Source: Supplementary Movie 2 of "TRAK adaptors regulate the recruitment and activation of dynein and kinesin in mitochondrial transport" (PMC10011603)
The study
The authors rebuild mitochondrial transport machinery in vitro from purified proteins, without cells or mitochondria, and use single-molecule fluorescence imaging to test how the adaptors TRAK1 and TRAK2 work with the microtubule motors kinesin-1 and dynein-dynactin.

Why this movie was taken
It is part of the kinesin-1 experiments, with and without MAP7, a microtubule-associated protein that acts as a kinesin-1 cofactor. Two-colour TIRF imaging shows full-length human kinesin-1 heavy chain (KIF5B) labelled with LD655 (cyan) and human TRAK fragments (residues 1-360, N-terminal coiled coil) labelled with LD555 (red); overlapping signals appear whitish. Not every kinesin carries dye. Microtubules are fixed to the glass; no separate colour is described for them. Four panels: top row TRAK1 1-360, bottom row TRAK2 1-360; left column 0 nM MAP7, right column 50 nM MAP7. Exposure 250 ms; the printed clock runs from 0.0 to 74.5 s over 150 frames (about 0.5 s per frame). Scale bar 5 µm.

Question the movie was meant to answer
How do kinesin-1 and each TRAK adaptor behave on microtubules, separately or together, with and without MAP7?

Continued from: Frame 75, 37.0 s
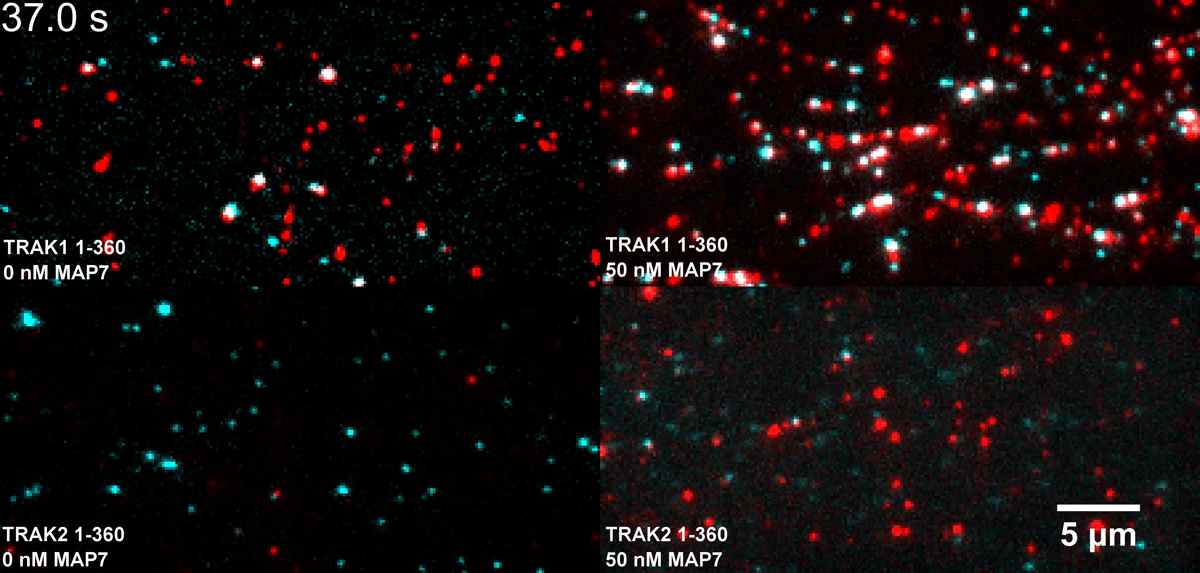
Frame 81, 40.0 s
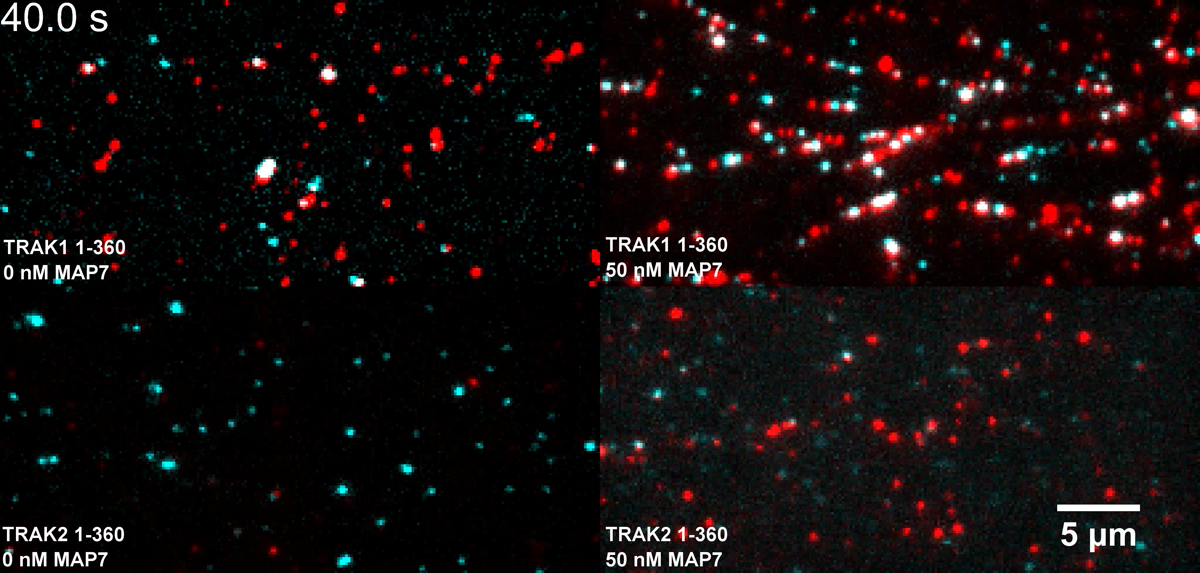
Kinesin-1 with TRAK1 now shows how traffic forms. Without MAP7, the large complex covers about 3.4 µm in 3 s and catches the long-followed slow one, which gains only about 1 µm; by 40.0 s their signals merge. The two have followed the same microtubule from its entry into view. The follower crosses the stretch where the leader had crawled without slowing further, so differences between the complexes matter as well as local obstacles.

With MAP7, a TRAK1-rich group likewise advances about 2.8 µm and closes behind a kinesin-TRAK1 spot gaining 1.3 µm. On the curved track, another complex moves steadily the opposite way, 1.4 µm toward a stationary one, and the convoy packs behind a front that does not advance. Slow or halted complexes therefore probably seed the crowded files.

TRAK2 with MAP7 keeps moving in both directions. Several spots cover 2-3 µm within the 3 s, mostly near 1.1 µm/s, and a labelled TRAK2-kinesin pair advances until 38.5 s. Without MAP7, kinesin still moves without detectable TRAK2.

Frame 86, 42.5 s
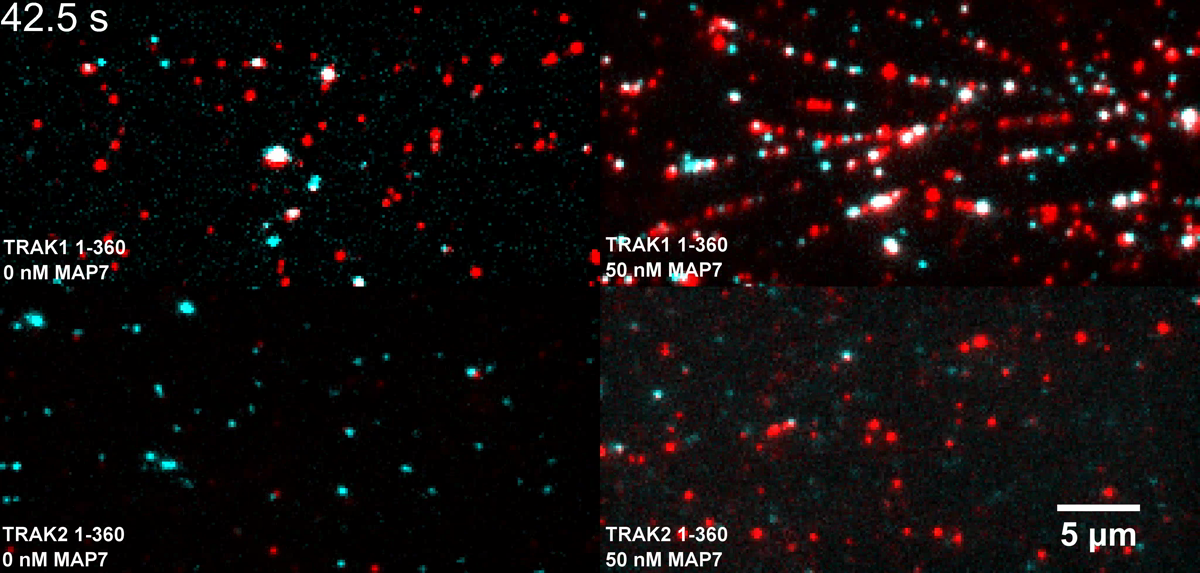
Kinesin-1 now shows what happens when a fast TRAK1 complex meets a slower one. Without MAP7, the two complexes merged at 40.0 s advance only about 1 µm, almost all in the first 1.5 s, then nearly stop, although the follower had been moving near 1 µm/s. They share a microtubule, so the faster complex is probably held up behind the slower one. A smaller co-labelled complex nearby moves about 1 µm in roughly the opposite direction.

With MAP7, a TRAK1-dominated group leaves the side of the stationary complex on the curved track and travels about 2.4 µm, while that complex stays put and gathers a trailing kinesin. A kinesin-rich TRAK1 cluster on another track moves about 2 µm and strings out, and the diagonal convoy packs behind its fixed front.

TRAK2 with MAP7 makes fast runs on several tracks, about 3 µm each in 2.5 s, again without clear dyed kinesin. Without MAP7, a kinesin walks about 1.3 µm and ends beside the TRAK2 spot that wanders along one line; without sustained joint movement, this contact is not evidence of binding.

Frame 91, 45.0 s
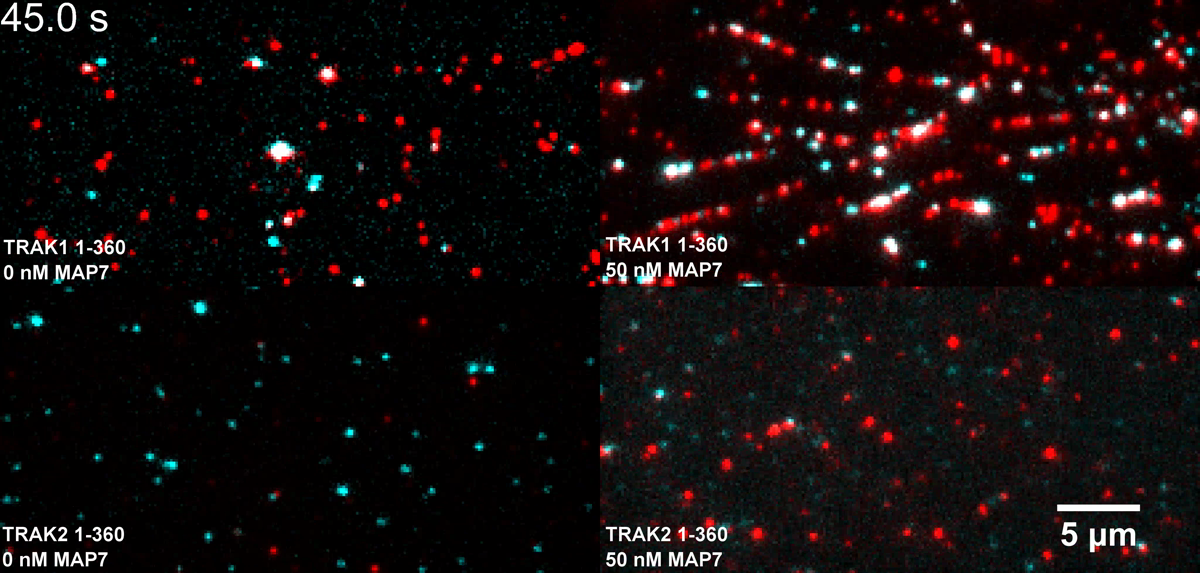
Kinesin-1 with MAP7 continues sustained TRAK2 transport: one TRAK2 spot travels about 2.8 µm in 2.5 s at a steady 1.1 µm/s. A brighter TRAK2 group moves 1.6 µm in 1.5 s, apparently overlapping and passing a small TRAK2 spot before stopping. Neither carries visible kinesin, so undyed motors remain the likely drivers. A third TRAK2 spot advances slowly with a kinesin signal beside it throughout, near 0.7 µm/s, showing that labelled pairs form as well. Without MAP7, one kinesin creeps about 0.8 µm with no TRAK2. The TRAK2 spot contacted at 42.5 s drifts back along its line by over half a micrometre as two kinesin signals separate beside it, so that contact looks like chance.

Without MAP7, the merged TRAK1 complexes now barely advance, about 0.3 µm. The slow leader has therefore nearly halted too, and a microtubule end or obstacle may be holding both.

With MAP7, more TRAK1 gathers behind two stationary kinesin-TRAK1 complexes, extending their queues. Another kinesin-rich cluster still advances nearly 1 µm with a TRAK1 file trailing it, so local blockage, rather than general arrest, best explains this traffic.

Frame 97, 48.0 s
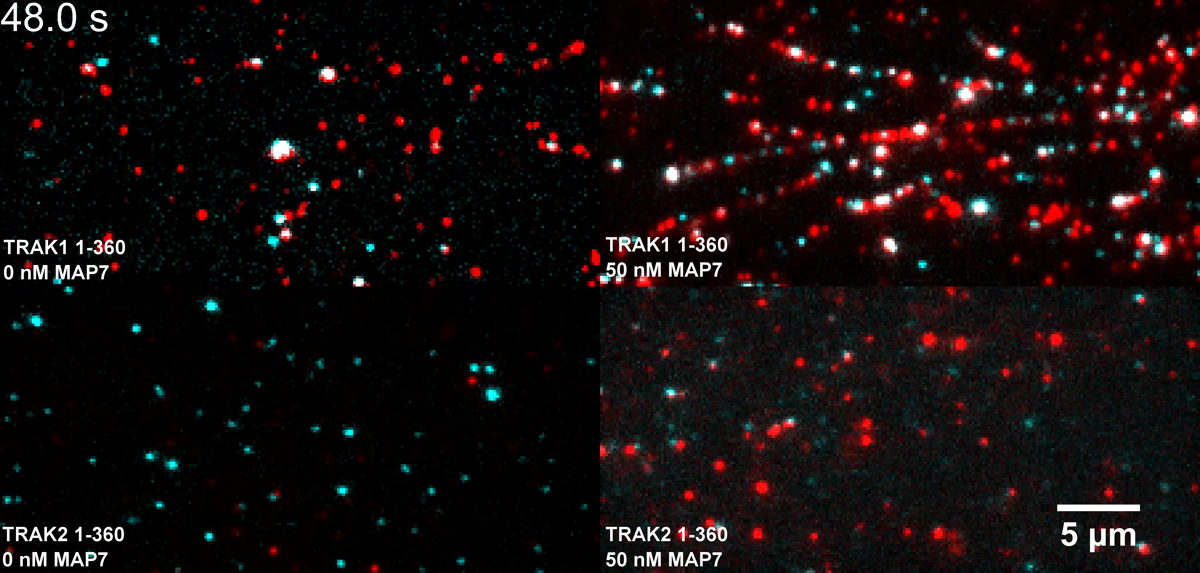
Kinesin-1 now visibly accompanies TRAK2 on long runs with MAP7. One bright TRAK2 spot gains a kinesin signal by about 47 s and travels about 3 µm between 45.5 and 48 s, and a slower pair keeps both labels over about 2 µm. Another TRAK2 spot covers about 3.5 µm in 3 s, near 1.2 µm/s, without visible kinesin. Yet another, parked for about 1.5 s, then moves roughly 1.4 µm. At least some stationary TRAK2 is therefore paused and not permanently stuck. Without MAP7, a bright kinesin appears beside the wandering TRAK2 spot and walks nearly 2 µm away along the same line, leaving it behind. Since that TRAK2 slides along the line, it is probably on the same microtubule, so proximity alone is evidently not enough for pickup.

Without MAP7, the merged TRAK1 complexes have stopped, in keeping with an end or obstacle.

With MAP7, one co-labelled TRAK1 cluster splits: part advances about 1.5 µm while the rest stays, so its members are probably separate complexes. On the curved track, the stationary complex becomes dominated by kinesin, probably because more motors arrive. Elsewhere, a TRAK1 file extends beyond a stationary co-labelled spot, suggesting bypass or a crossing track.

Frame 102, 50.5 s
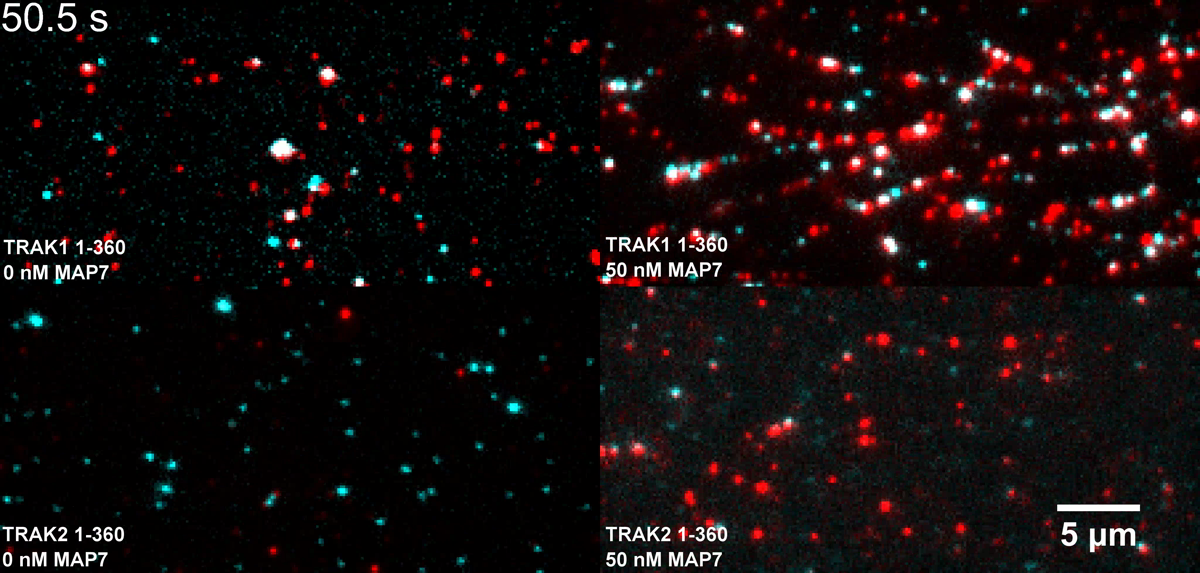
Kinesin-1 now carries TRAK2 even without MAP7, the first such run I can follow. A dim TRAK2 spot and a kinesin appear together at about 48 s and advance about 1.7 µm in 2.5 s, near 0.7 µm/s. So MAP7 is not strictly required, although such events are rare without it. Another kinesin there creeps 0.7 µm without detectable TRAK2.

With MAP7, two bright TRAK2 spots advance steadily in the same direction, each about 2.7 µm in 2.5 s, or 1.1 µm/s, while one between them barely moves. Matching speeds suggest the same kind of motor complex, here probably with undyed kinesin. A separate TRAK2 spot still moves with visible kinesin.

With MAP7, a kinesin-rich TRAK1 cluster travels about 2 µm, while on another track more kinesin and TRAK1 collect behind a stationary complex, turning one bright spot into a short queue. The halted complex on the curved track keeps an overlapping core beside a kinesin-rich flank, which fits kinesin arriving next to it.

Without MAP7, the merged TRAK1 complexes remain stopped. Nearby, TRAK1 briefly smears over nearly 2 µm in one exposure beside a kinesin, another possible case of lattice diffusion.

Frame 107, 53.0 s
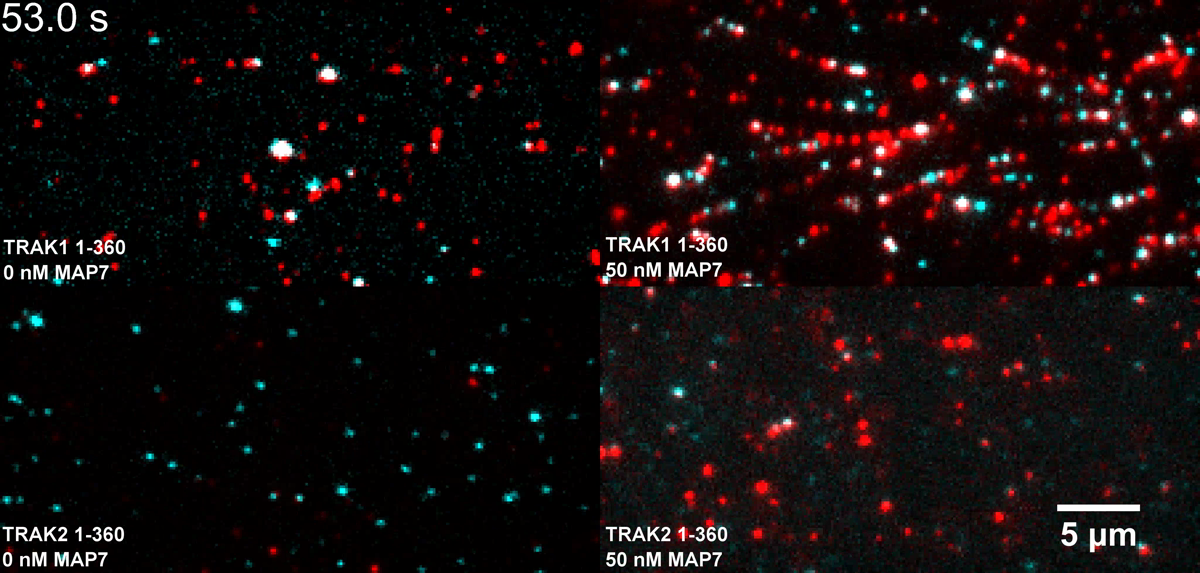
Kinesin-1 with MAP7 extends both TRAK2 runs from 50.5 s: each spot gains about 2.6 µm in 2.5 s, still near 1.1 µm/s, bringing each total above 5 µm in 5 s. TRAK2 complexes can therefore be highly processive, although kinesin is undetected on these two. One is closing on the slow TRAK2 spot and is now about 1 µm behind it, so if they share a track, the next frames will test whether it can pass. Without MAP7, the TRAK2-kinesin pair gains another 2 µm, near 0.8 µm/s, and passes a stationary TRAK2-kinesin spot without stopping. Other bright kinesins there walk about 1.4 and 0.7 µm without TRAK2, and an isolated TRAK2 spot vanishes without visible travel, by detachment or bleaching.

With MAP7, a kinesin-rich spot advances about 2 µm along the diagonal TRAK1 track into its queue. On the curved track, the halted cluster separates: its co-labelled core shifts roughly 0.5 µm while the kinesin-dominated part stays. These were probably separate complexes held close together. A kinesin-rich TRAK1 cluster elsewhere compacts at its front, as if newly blocked.

Without MAP7, the merged TRAK1 complexes remain stopped.

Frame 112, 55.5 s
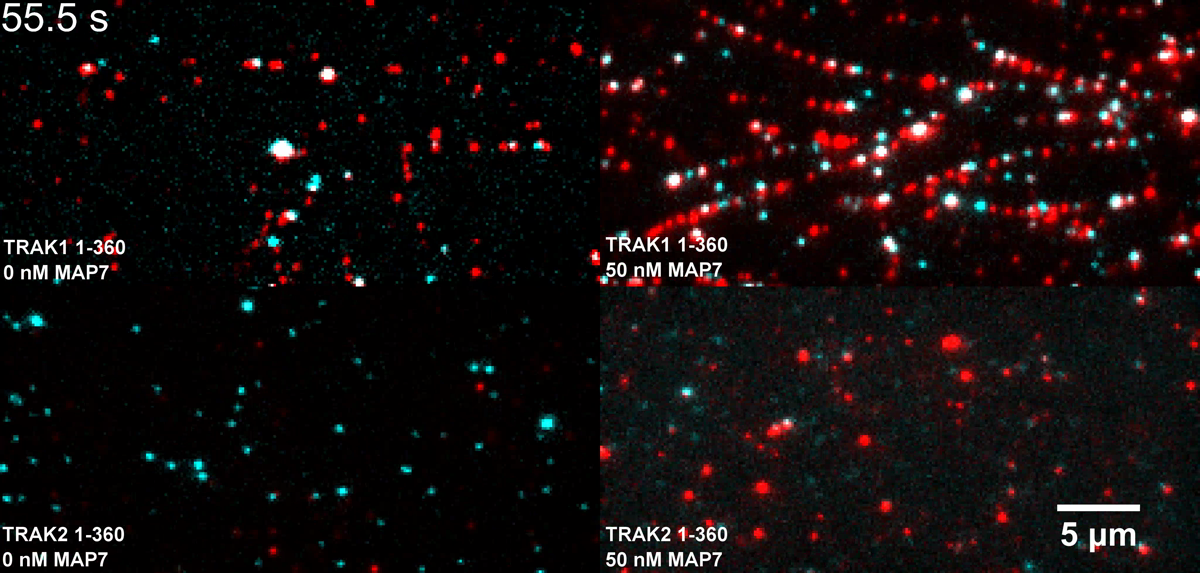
Kinesin-1 with MAP7 now gives an answer to the TRAK2 encounter set up at 53.0 s: the runner reaches the slow TRAK2 spot within 0.5 s, their signals merge, and nothing emerges by 55.5 s. If they share a microtubule, a slow or paused complex can therefore block a fast one, as with TRAK1. The other TRAK2 runner gains about 2.3 µm, taking its total beyond 7 µm, then pauses. A bright TRAK2 spot also appears, probably by landing, and moves about 1 µm in 1 s in the opposite direction. Without MAP7, the TRAK2-kinesin pair pauses from about 53.5 to 55 s and then sets off again with both labels together. It therefore survives a pause as one complex. Other kinesins advance only about 0.7-0.8 µm without TRAK2.

With MAP7, one TRAK1 file packs against a fixed front while about 2.5 µm of its tail clears, and another TRAK1 group runs into a stationary co-labelled spot. The upper track refills with TRAK1, and a lower diagonal path that had thinned at 50.5 s is densely lined again, so loading continues despite the queues.

Without MAP7, TRAK1 and kinesin now line up over about 8 µm, showing that several complexes can load one track without MAP7. The merged complexes remain stopped.

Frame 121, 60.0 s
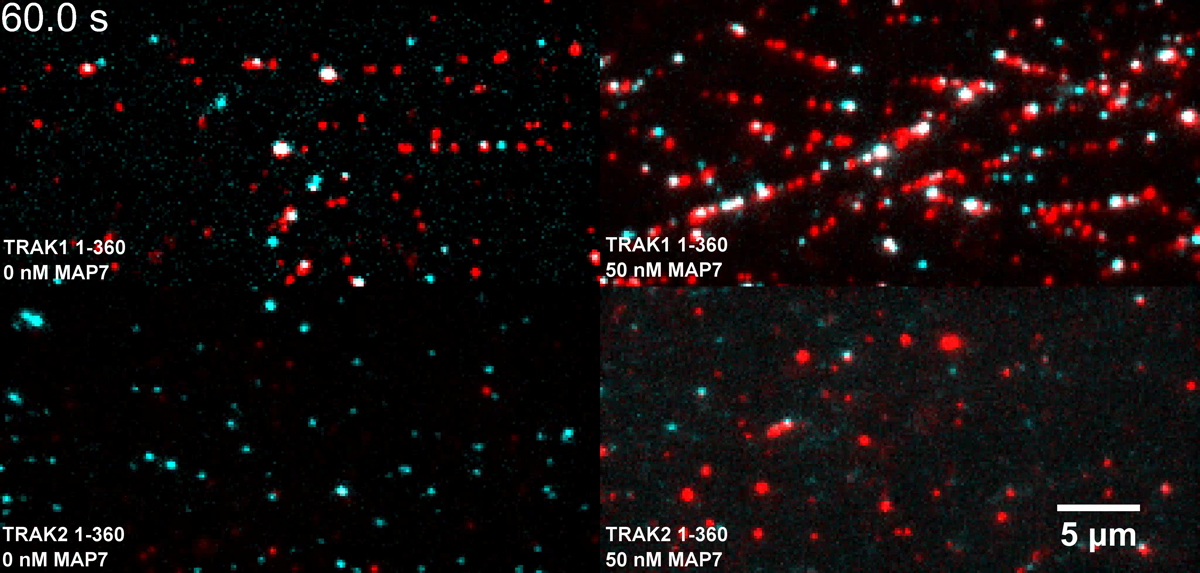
Kinesin-1 with MAP7 now appears to drive TRAK2 out of a stationary cluster. The bright TRAK2 cluster broadens at 58.0 s, then a smaller spot emerges and travels about 1.7 µm in 1.5 s, near 1.1 µm/s, without clear dyed kinesin. Either a paused complex restarted or a runner hidden in the cluster got past. If this is the 55.5 s encounter, that block was only temporary. Without MAP7, the TRAK2-kinesin pair runs about 1.9 µm more and joins a stationary kinesin by 58 s, where its TRAK2 stays. In all it has covered about 6.5 µm in 10 s. Two other kinesins each walk about 1.3 µm with no detectable TRAK2.

With MAP7, the long-halted TRAK1 core on the curved track creeps about 1 µm. Behind it, a co-labelled complex catches the stationary kinesin-rich spot by 59.0 s, and the merged signal moves on about 0.7 µm, so the kinesin there was probably paused, though it could have detached as the newcomer passed. Elsewhere, a short TRAK1 tail collapses onto a fixed co-labelled spot.

Without MAP7, the 8 µm TRAK1 row persists, and a co-labelled complex with a trailing kinesin advances slowly along it, while the merged complexes remain stopped.

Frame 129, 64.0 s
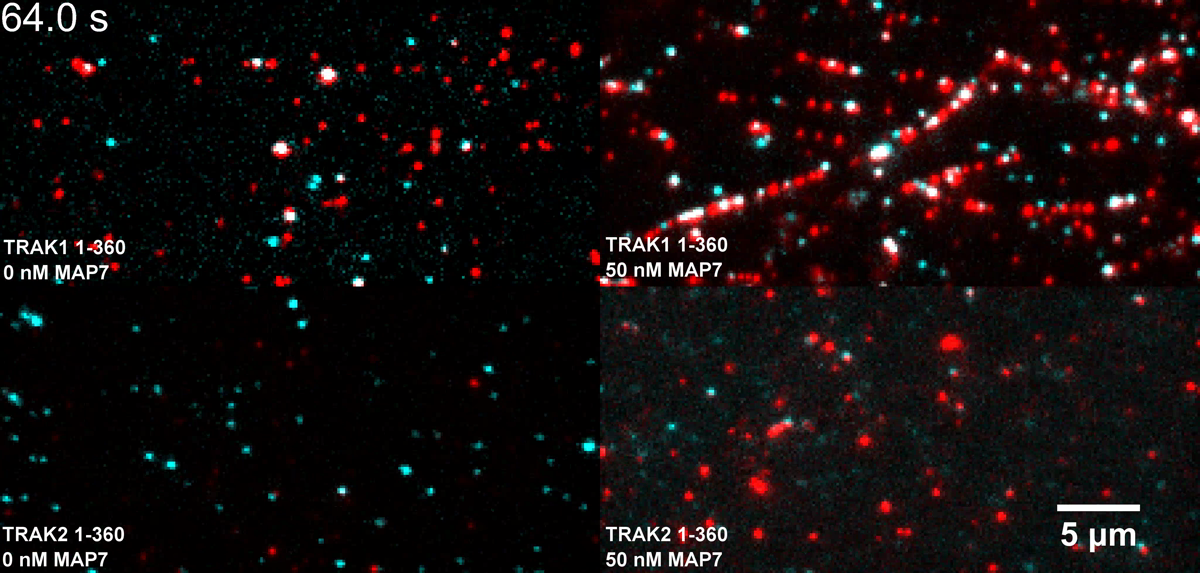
Kinesin-1 with MAP7 again drives TRAK2 on fast runs. One TRAK2 spot travels about 4.5 µm in 3.5 s, near 1.3 µm/s, and a second, arriving at an angle, covers about 3 µm in 2.5 s. By 64.0 s they lie roughly 1 µm apart, probably near crossing microtubules. Neither carries clear dyed kinesin. Without MAP7, two kinesins walk only about 1.4 µm each in 4 s, without detectable TRAK2.

With MAP7, TRAK1 disappears from much of one long path between about 59 and 61.5 s, at nearly the same time on both sides of the diagonal, while a new arc of TRAK1 and kinesin appears nearby. Motors could not clear so much track so fast; a microtubule probably came loose and shifted with its passengers. On the curved track, the co-labelled TRAK1 complex that merged with kinesin at 59.0 s advances about 2.5 µm and joins the core ahead, so slow complexes keep feeding this queue. Elsewhere, an incoming TRAK1 group closes about 1.5 µm onto a fixed co-labelled spot.

Without MAP7, the trailing kinesin catches the co-labelled complex on the TRAK1 row at about 62 s, and together they creep on; the complex gains about 1 µm in all. The row itself thins slightly.

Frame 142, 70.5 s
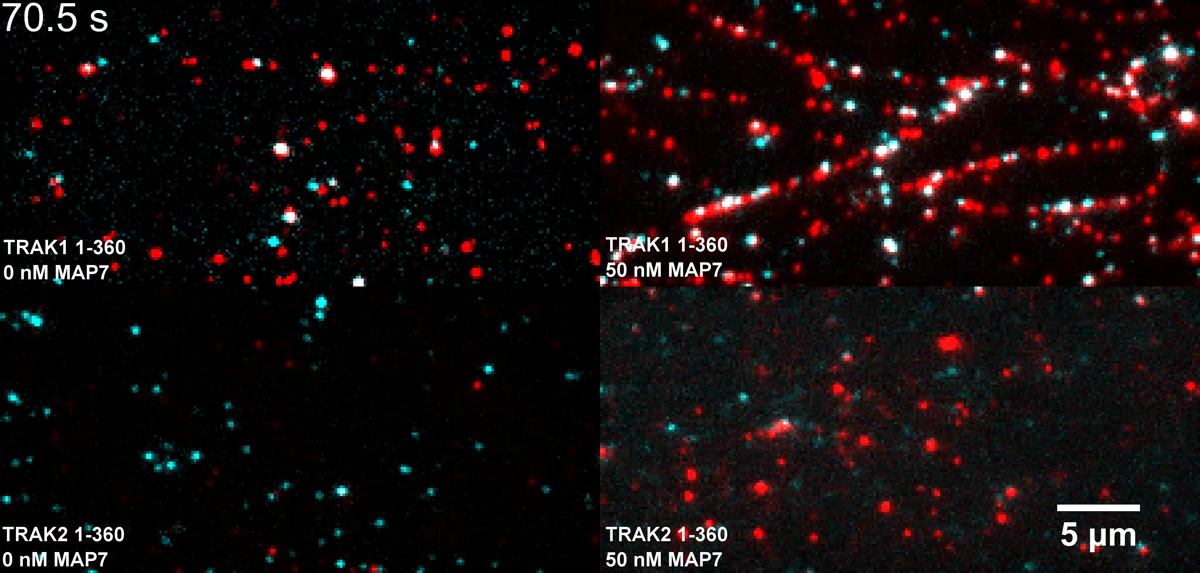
Kinesin-1 with MAP7 keeps loading TRAK1 onto tracks that had partly emptied. By 70.5 s, a mostly TRAK1-labelled file extends about 12 µm from the stationary complex on the right-hand middle track, roughly twice its earlier length. On the upper left, TRAK1 lines up over nearly 8 µm and bunches at a front fixed since 68.5 s. Meanwhile the far end of the diagonal convoy thins. Queues thus fill and drain track by track while total occupancy stays high.

Without MAP7, the TRAK1-kinesin complex on the horizontal row keeps creeping, nearly 2 µm by about 67-68 s, and reaches stationary TRAK1 at the row's end, while the row around it largely disappears. Loading there looks transient.

TRAK2 with MAP7 is still transported over long distances: one spot covers about 7.7 µm in 6.5 s, and another about 6 µm in 5 s with a weak kinesin signal just ahead of it. One spot, probably newly landed, appears by 66.0 s and stays put, so binding need not lead promptly to transport. Without MAP7, a kinesin creeps about 1.7 µm in 6.5 s without detectable TRAK2.

